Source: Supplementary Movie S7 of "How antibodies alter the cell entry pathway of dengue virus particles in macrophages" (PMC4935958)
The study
The authors compare how dengue virus particles, with or without bound antibodies, enter P388D1 cells, a mouse macrophage-like line that carries Fc-gamma receptors. They use particle tracking, endocytosis inhibitors, mutant proteins and live imaging of actin.

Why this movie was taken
It is part of the live imaging of single virus particles and the actin cytoskeleton. The cell expresses eYFP-Actin (green, reports actin). The virus is immature (prM-containing) dengue virus, labelled in its membrane with the lipophilic dye DiD (red), coated with antibody before being added to the cells; for live imaging the virus was UV-inactivated. Single panel, spinning disk confocal, 63x objective, 37 °C, one focal plane only, so objects can move out of focus. One image every 4.5 s; the legend gives 16 frames (the file has 17), so a little over 1 min. No clock or scale bar is printed, and the time after virus addition is not stated.

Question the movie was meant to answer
How do the virus particle and the actin-labelled cell behave relative to each other over time?

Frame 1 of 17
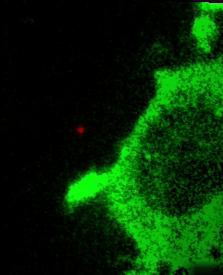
The macrophage has not yet engaged the virus in this plane: the DiD-labelled particle lies clear of the cell, in the bay between its flank and a stout protrusion. The particle could be held by a membrane extension too thin, too actin-poor or too far out of focus to see. A dengue virion is only about 50 nm across, so the spot cannot distinguish one virion from a small antibody-linked cluster.

Immature particles retain prM, which hinders receptor binding and fusion. In other work, antibody bridges them to Fc-gamma receptors, and clustered receptors signal through Syk and Rho-family GTPases to drive actin assembly. The movie asks whether the particle simply drifts to a passive surface or the cell's actin-driven protrusions take part in capturing it.

The cell already has active-looking edges. eYFP-Actin is most concentrated in the protrusion and runs as a cortical band along the flank to a corner that may be a small ruffle, while the dim rounded interior is probably the nucleus. Because eYFP-Actin reports monomer as well as filament, and thickness adds signal, brightness alone does not prove polymerization. The protrusion precedes any visible contact, so it may be ordinary macrophage probing rather than a response to this particle.

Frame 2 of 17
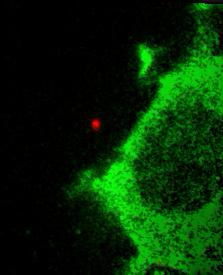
The macrophage is remodelling its edge within a single 4.5 s interval, still without visible contact with the virus. The stout protrusion has lost its dense eYFP-Actin, leaving a faint veil beyond a broad, actin-rich base. The cell has probably pulled it back or swung it out of the focal plane as a ruffle; disassembly of its filaments could contribute. Meanwhile an actin-rich fold brightens just off the upper corner, where only a very faint haze lay before. A dim actin bridge already runs from it toward the corner, so it is probably a ruffle joined to the cell rather than a fragment. A bright actin mass farther along the top of the cell dims at the same time. Edges turning over at several separate sites fit general macrophage ruffling better than a response aimed at the particle.

The particle has shifted modestly toward the flank, and its DiD signal is brighter, probably because it is better focused. Judged against the cell's size, it moved only a micrometre or two, whereas a freely diffusing virion would typically travel ten micrometres or so. Clustering alone could not slow it that much, because a cluster would have to be micrometres wide and the spot is far smaller. It may be tethered to unseen membrane or otherwise attached, though one step cannot decide.

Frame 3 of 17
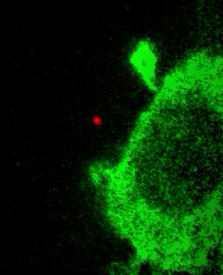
The macrophage is building up the actin-rich fold off its upper corner into a broad lobe, now seen tapering to a thin stalk that reaches the flank. This supports the earlier reading of a ruffle joined to the cell rather than a detached fragment. Growth within 4.5 s is plausible for Arp2/3-driven branched actin assembly, but a sheet tilting into the focal plane would look similar. The small dim spot inside the lobe could be a gap between folded membranes or a small fluid-filled vacuole.

At the lower protrusion, the faint veil has gone and a short, hooked fold remains on the base, consistent with withdrawal or folding back.

The antibody-coated particle has moved only a fraction of a micrometre and still touches no visible actin. A second small step strengthens the case that it is restrained, though by what remains unseen. The lobe is growing well away from it, so there is still no sign of a targeted response.

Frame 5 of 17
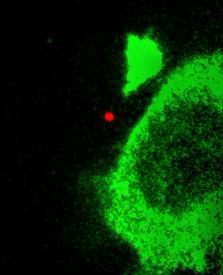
The macrophage is expanding its upper lobe into a broad actin-rich sheet, and for the first time part of it extends toward the virus. A pointed tip formed on the side facing the bay, then reached about a micrometre further in 4.5 s as the sheet filled in behind it. That speed suits branched-actin ruffling, although a tilting sheet could mimic it. The stalk to the flank has left this plane, so the sheet is probably joined to the cell above or below. The dim spots inside it shifted and vanished, favouring gaps between folds over the vacuole suggested earlier.

The particle has advanced about half a micrometre in each of two successive steps, so the gap to the sheet is closing from both sides. Steps this small are far below free diffusion even for a sizeable cluster, so a membrane tether or other attachment is the likelier restraint, with flow or movement of the cell adding to the drift. No eYFP-Actin thread links particle to cell here, so any tether is actin-poor or out of plane. The lower protrusion has meanwhile faded to a veil. Targeting is now possible, but without visible contact, chance ruffling remains equally plausible.

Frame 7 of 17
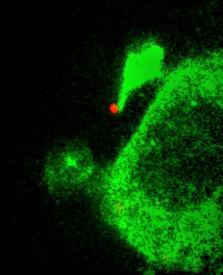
The macrophage has now reached the virus: its upper actin-rich sheet has sent a narrow finger to the antibody-coated particle, the first visible contact. The particle first moved just under a micrometre toward the sheet's tip, which held still, and then paused while the finger grew roughly a micrometre to its side within 4.5 s. The sheet's far edge drew in at the same time, so the cell may have swung or reshaped existing actin as well as polymerizing more at the tip.

A faint eYFP-Actin overlap on the particle, hinted at even before contact, could mean a thin actin-containing extension already held it, though blur or spectral bleed-through would look alike. Such proximity would allow Fc-gamma receptors to bind the antibody, but does not prove it; joint movement from here would be better evidence.

Meanwhile the lower protrusion has raised a new rounded, thin lobe away from the virus, so general ruffling continues. Targeting looks more plausible, but chance contact remains possible.

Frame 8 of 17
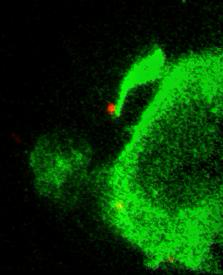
The macrophage keeps its contact with the virus and slides its actin-rich finger along the particle's side, so that the tip now reaches roughly half a micrometre past it. The sheet behind narrows from a broad block to a leaf shape over the same 4.5 s, and its rear is now plainly continuous with the upper flank in this plane, which confirms that it is a ruffle of this cell. The cell is therefore probably reshaping or tilting an existing ruffle, with any new polymerization at the tip adding to that.

The particle has essentially stayed in place. Its tiny outward shift matches a shift of the whole cell in the image, so it gives no evidence that Fc-gamma receptors have gripped the antibody. The particle lies against the finger without visible wrapping, and is not yet being drawn toward the cell body.

The thin lower lobe spreads about a micrometre farther outward, so ruffling continues elsewhere. A DiD spot overlapping the lower cortex, faint before, is now clearer, and another lies at the cell's lower margin. They may be other particles on or inside the cell, coming into focus.

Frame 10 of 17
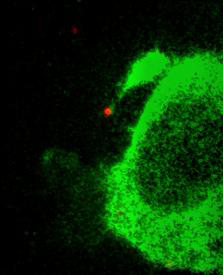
The macrophage is thinning its finger but has not lost the virus. The particle first shifted outward about half a micrometre to sit at the finger's tip, then moved slightly back while the finger's outer part faded to a faint eYFP-Actin thread that still reaches it. Filament disassembly, stretching or tilting out of focus could each explain the thinning. The thread favours a thin membrane tether, perhaps with Fc-gamma receptors holding the antibody. The particle's small steps also argue for restraint, as free diffusion would have carried it out of view. Other DiD spots behave differently from one another: one well outside the cell appears in a single frame, as a free particle would, whereas two overlapping the cell persist through this interval with little movement, as bound or internal particles would.

The thick part of the sheet remains joined to the upper flank at its rear, most broadly in the middle of this interval, when the cleft between them almost closed. The ruffle may be starting to fold back or withdraw, but the particle has not followed it inward.

The lower lobe has dimmed stepwise to a small arc, consistent with ordinary ruffle turnover or loss of focus.

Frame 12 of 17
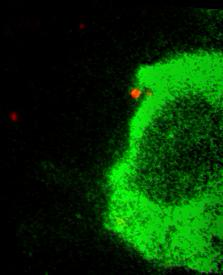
The macrophage is folding its ruffle back into the cell body, and the virus comes in to the cell edge after it. The sheet first merged broadly with the upper flank while its finger shrank to a faint eYFP-Actin haze. In that step the particle slid just under a micrometre along the flank toward the sheet's base, without getting closer to the flank, and part of that movement was the whole cell shifting. The sheet then shortened into a blunt corner, and the particle moved almost two micrometres inward in 4.5 s, ending in the notch beside the cortex.

A distant DiD spot and the nucleus barely moved during that inward step, so drift of the cell in the image cannot account for it. The dense edge of the ruffle withdrew first and by less than the particle then travelled, so the two did not move as one block. A thin remnant of the finger, held by Fc-gamma receptors and pulled in by actin flow and myosin, would explain this; macrophage filopodia have been reported to pull targets inward (PMC3791455). No continuous thread is resolved at the middle step, however, and local flow remains possible.

A second, dimmer DiD spot now sits in a small actin-poor pocket in the adjacent cortex. It may be another particle in a membrane fold or early vesicle; the main particle still looks outside, so uptake is not shown. The lower lobe has nearly vanished.

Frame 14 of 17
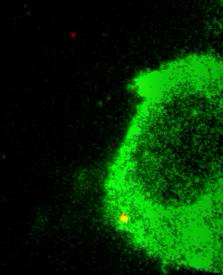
The macrophage appears to be closing actin over the site where the virus docked, although the main particle's fate is now ambiguous. Within 4.5 s the bright DiD spot left the notch, and a ragged eYFP-Actin fringe filled the space it had occupied. One dim DiD spot remained inside the cortex, then also disappeared as the corner became a dense actin mass, leaving only a faint DiD trace at its outer fringe.

The spot that remained lay very near the second particle's earlier position, so it may be that particle, with the main one carried out of focus or released. Alternatively, the main particle was drawn in a micrometre or two and dimmed. A fold closing over receptor-bound virus would fit macropinocytosis-like or phagocytic uptake; in other macrophages, ruffles that curl and fuse back with the surface can form macropinosomes (PMC8355319). A collapsing ruffle could look the same, and one plane cannot show that membrane has sealed.

Meanwhile the lower DiD spot brightened steadily within the cell's outline and moved little, consistent with a particle coming into focus on or inside the cell.

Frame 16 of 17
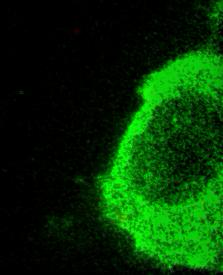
The macrophage still holds, or regains, a DiD-labelled particle at the corner where the ruffle folded in. A clear spot reappears inside the eYFP-Actin edge at the blunt tip 4.5 s after the last view, close to the faint trace seen there, then is lost again as the upper side of the corner draws back about half a micrometre and flattens into the cortex. Movement through focus probably explains the coming and going. The site fits the docked virus, but the gaps in tracking mean it could be the second particle.

Actin around the spot followed by withdrawal is what receptor-bound virus carried in by a collapsing ruffle would look like. The spot's final disappearance could instead mean it slid above or below the plane, still on the surface, so sealed uptake remains unproven.

The lower DiD spot fades over both steps almost in place, more like drift out of focus than transport inward. Nearby, the flank raises small actin points, so ruffling there continues without visible need of the captured virus.

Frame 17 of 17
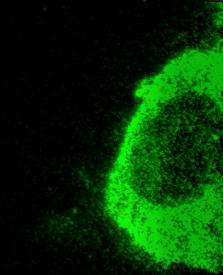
The macrophage raises a new small ruffle at the corner where the virus was last seen. Within 4.5 s the flattened edge puts out a rounded, actin-rich knob about half a micrometre long, with a thin rim curving back over a small actin-poor pocket. The pocket could be a gap between folds or a forming macropinocytic cup, but it holds no clear DiD signal, so it cannot be called a virus-containing compartment. Renewed folding could reflect continuing Fc-gamma receptor signalling, or simply a ruffle-prone site. The lower DiD spot is no longer detectable. The pointed flank nearby has rounded off, but a thin, dim actin streak and a low veil remain just outside it, so weak probing continues there.

Over the whole movie, the ruffle reached the antibody-coated particle outside the cell body, and the particle came in to the cell edge as that ruffle folded back, following slightly behind its dense actin. That supports capture by an actin-rich protrusion, probably through Fc-gamma receptors. Whether the ruffle was aimed at the virus, and whether the virus was internalized, remain unresolved.

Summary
The macrophage continually raises and withdraws actin-rich ruffles, and one of them meets an antibody-coated virus particle outside the cell body. At 0 s the particle lies free of visible actin. By 4.5 s the cell has lost its dense lower protrusion from this plane while an upper fold brightens, which widens into a sheet by 18 s; the particle moves about a micrometre in the first step and half a micrometre or less in each later one. At 27 s a narrow finger reaches the particle, and by 31.5 s it lies along the particle's side. The finger thins to a thread by 40.5 s, then the ruffle merges with the cell body, and between 45 and 49.5 s the particle moves almost two micrometres inward to rest beside the cortex. By 58.5 s only a faint trace of DiD remains there among dense actin; a clear spot reappears at about 63 s and is gone by 67.5 s. At 72 s the site raises a small new ruffle. Sizes are judged against the nucleus.

From other work, antibody links immature virus to Fc-gamma receptors (PMC2798752), which signal actin assembly. Neither step is reported directly here.

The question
The movie answers partly. The cell does not wait passively: an actin-rich extension advances toward the particle (frame 5), touches it (frames 7 and 8) and stays with it as it thins (frame 10). As it folds back, the particle follows (frames 11 and 12), a step not shared by the nucleus or a distant DiD spot. The dense actin withdrew before the particle came in and no continuous thread is resolved between them at that moment, so a physical link is inferred. The particle also moves toward the cell before contact, so the approach is mutual. Capture by an actin-rich protrusion is well supported, but for one particle in one plane. The authors present this as an example of one type of uptake ("Type 2"), but frames 14 to 17 do not by themselves establish internalization, because spots come and go and identity is uncertain. With no antibody-free or receptor-blocked comparison, the movie cannot show that the extension was aimed at the virus or depended on Fc-gamma receptors.

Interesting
The particle moved toward the cell before visible contact (frames 1 to 5), in steps too small for free diffusion of a virion or even a sizeable cluster. A thin tether could already have held it, but no eYFP-Actin thread is detectable then, so it would have to be actin-poor or out of plane; flow or movement of the cell could add to the drift. Confidence is low; a membrane dye with fast volumetric imaging, and inert beads as flow tracers, would test it.

Reaching a particle need not mean keeping it. In the paper's companion movie of antibody-coated standard virus (S8), thin actin extensions reach toward particles and withdraw, and particles remain outside the cell in its last frames. Ruffles also formed here at several sites, including a thin lobe away from this particle (frame 8), and a mock-treated cell (S4) keeps a small actin-rich knob without virus. The cell may sweep its surroundings and catch virus by chance. I am confident of the ruffling, moderately of this reading. Compare the direction of ruffles and the fraction of contacts that bring a particle in, with and without antibody and with Syk inhibited.

A small ruffle with an actin-poor pocket formed where the particle was last seen (frame 17). It could be a macropinocytic cup or continued local receptor signalling, but it held no clear DiD. Confidence is low; fluid-phase dextran, a PIP3 reporter and surface quenching of the viral label would help distinguish these.

